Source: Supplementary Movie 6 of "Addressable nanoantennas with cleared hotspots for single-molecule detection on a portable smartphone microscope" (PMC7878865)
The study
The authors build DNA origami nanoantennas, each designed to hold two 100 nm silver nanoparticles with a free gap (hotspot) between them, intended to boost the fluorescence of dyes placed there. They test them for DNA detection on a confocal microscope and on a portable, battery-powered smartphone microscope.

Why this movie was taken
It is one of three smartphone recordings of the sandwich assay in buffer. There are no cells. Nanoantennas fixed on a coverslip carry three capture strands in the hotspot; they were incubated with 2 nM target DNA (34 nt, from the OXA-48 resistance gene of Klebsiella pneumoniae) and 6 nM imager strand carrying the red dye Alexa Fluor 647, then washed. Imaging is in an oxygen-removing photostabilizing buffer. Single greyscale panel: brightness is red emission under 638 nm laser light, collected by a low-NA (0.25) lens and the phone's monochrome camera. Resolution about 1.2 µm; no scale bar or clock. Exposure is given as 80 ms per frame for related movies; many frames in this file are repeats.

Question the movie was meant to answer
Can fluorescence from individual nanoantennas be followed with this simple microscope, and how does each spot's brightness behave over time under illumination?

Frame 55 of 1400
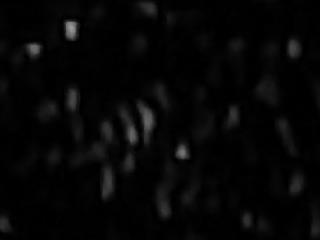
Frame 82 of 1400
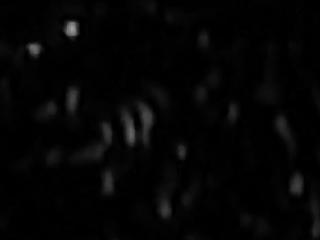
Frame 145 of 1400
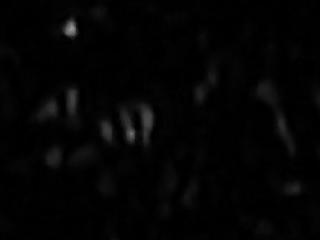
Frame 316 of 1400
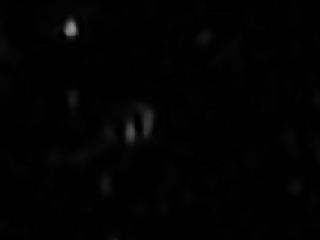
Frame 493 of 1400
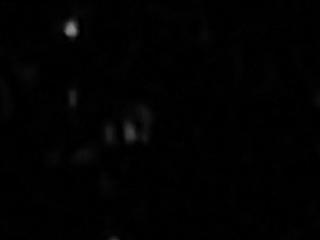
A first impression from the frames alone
A hotspot dark for about 258 frames switches back on at its old brightness, then off again. The antenna is steady from the start, reaches background by about frame 139, returns within about three frames near 397 at its earlier level, holds until about 436 and goes dark again. The same place, level and compact shape argue against detachment, permanent bleaching and a general illumination change. A single dye leaving a very long dark state is simplest. Other possibilities are a second dye bound there that had been dark from the start, or a leftover imager binding. Cyanine dyes are known to enter long-lived thiol-adduct and radical dark states; whether either happened here is inference. A dark period this long means an apparent one-step loss in this assay cannot be counted as bleaching.

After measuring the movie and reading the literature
A vanished glowing spot returns 20 seconds later
One of 34 spots that went dark in this movie came back about 20 seconds later in the same place and at about the same raw brightness, which fits ordinary slow dye blinking and is, by its timing, a trace the authors already plotted.

The first reader saw something real. The left spot of the upper-left pair is steady, vanishes between frames 136 and 139, is at background until 394, is fully bright at 397, and goes dark for good between 436 and 439. It is one event: 1 of 34 spots in this movie that went dark for at least 60 frames. Position is unchanged within scatter, raw brightness is 4803 before and 4860 after, and the dark interval shows no light above 3% in any kept frame. Nothing else in the field switches at those moments: the largest other rise is 9 grey levels against 96 here.

One measurement limits the claim of equal brightness. The bright neighbour dimmed between the two bouts, so the spot rose relative to it from 0.74 to 1.04. Returns in other movies are mostly dimmer than before, about 0.65 to 0.97. Equal brightness therefore describes this spot's raw signal and is weak proof of a single dye.

The better evidence is Movie 1, where antennas were designed with one dye and no imager: 2 of 30 spots that went dark came back. A single dye can thus do this here, and slow dye blinking is the simplest reading of the event (about 80%). A second dye in this hotspot is not excluded, since about a third of assay antennas hold two. No test in these files separates the two. The chemical cause is also untested: the buffer contains Trolox and oxygen removal without added free thiol, so a thiol adduct is not specially favoured. That is inference.

None of this is new. The Fig. 3e legend names 'long-time blinking events' and plots two. Supplementary Fig. 12a, fifth trace, reads 10.8 s on, 20.7 s off, 3.3 s on; at 80 ms per frame that is 135, 259 and 42 frames, against 138, 258 and 42 here. Two other traces in that panel fit this movie. By timing, the authors plotted this very event. Supplementary Figs 7b, 9b, 12b and 13 show further returns.

A caution remains. By one rule, 7 of 156 Alexa 647 spots in five movies returned after long darkness, so a few apparent losses are not final. The paper counts bleaching steps in 244 traces, and the parts read do not say how returns were scored. That dark states complicate counting this dye is already known (PMC9921631). The reader's stronger wording, that a one-step loss cannot be counted as bleaching, goes beyond this small fraction, though recordings of limited length would miss later returns.

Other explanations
1. Second dye in the same hotspot, dark from the start: about 12%. For: about one third of antennas hold two imagers and 8-11% three; equal raw level despite a dimming neighbour is not specific to one dye. Against: it must stay off for nearly 400 frames and then match in raw brightness; single-dye antennas also return (2 of 30). Not excluded.
2. Leftover imager binding: about 5%. Against: chamber washed and sealed (background), the only large rise in the field at that moment, and returns occur in Movie 1 without imager. No added-imager series exists to test it.
3. Focus, light, splice or codec artefact: under 2%. Slow changes in a neighbour are real, but no other spot switches and the timing matches the authors' plot.
4. Silver particle leaving and rejoining: under 1% (inference; not tested).

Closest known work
Nearest: PMC7878865 (source, opened): same behaviour and, by timing, the same trace. Nothing in the observation is left as new; only the effect of returns on step counts is not discussed in the parts read.
PMC9921631 (opened): counts Alexa 647 on DNA origami with a model having long dark states and a bleached state. Same dye and counting problem; differs in mercaptoethanol buffer and no silver.
PMC9884076 (opened): Alexa 647/Cy5 thiol-adduct off-states with light-driven or thermal recovery; differs in added thiol.
PMC12510279 (opened in part): later nanoantenna assay that recognises molecules by intensity and temporal blinking; no long dark trace compared.
PMC9858377, PMC13048983 (not opened, seen in search): step counting; blinking of labelled DNA.

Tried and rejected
- Field-wide jump: rejected; largest other change 9.4 at return and 18 at loss, against 96 and 104 for this spot.
- Position shift: none beyond scatter.
- Raw level mismatch: none found (p=0.66, n=14 each); the neighbour-normalised level did change (0.74 to 1.04).
- Faint light in the dark interval: none above 3% in kept frames.
- Uniqueness: rejected; 7 of 156 Alexa 647 spots by one rule. The rule misses or duplicates some edge sites; its Movie 5 level ratio (2.68) and one Movie 4 ratio (infinite) are unusable because the level just before darkness was already low or zero.
- A first, looser search flagged noise-level sites of 1-3 grey levels and was replaced by a check.
- Blips shorter than the sampling (every third frame here, every second or third elsewhere) cannot be excluded from these files.

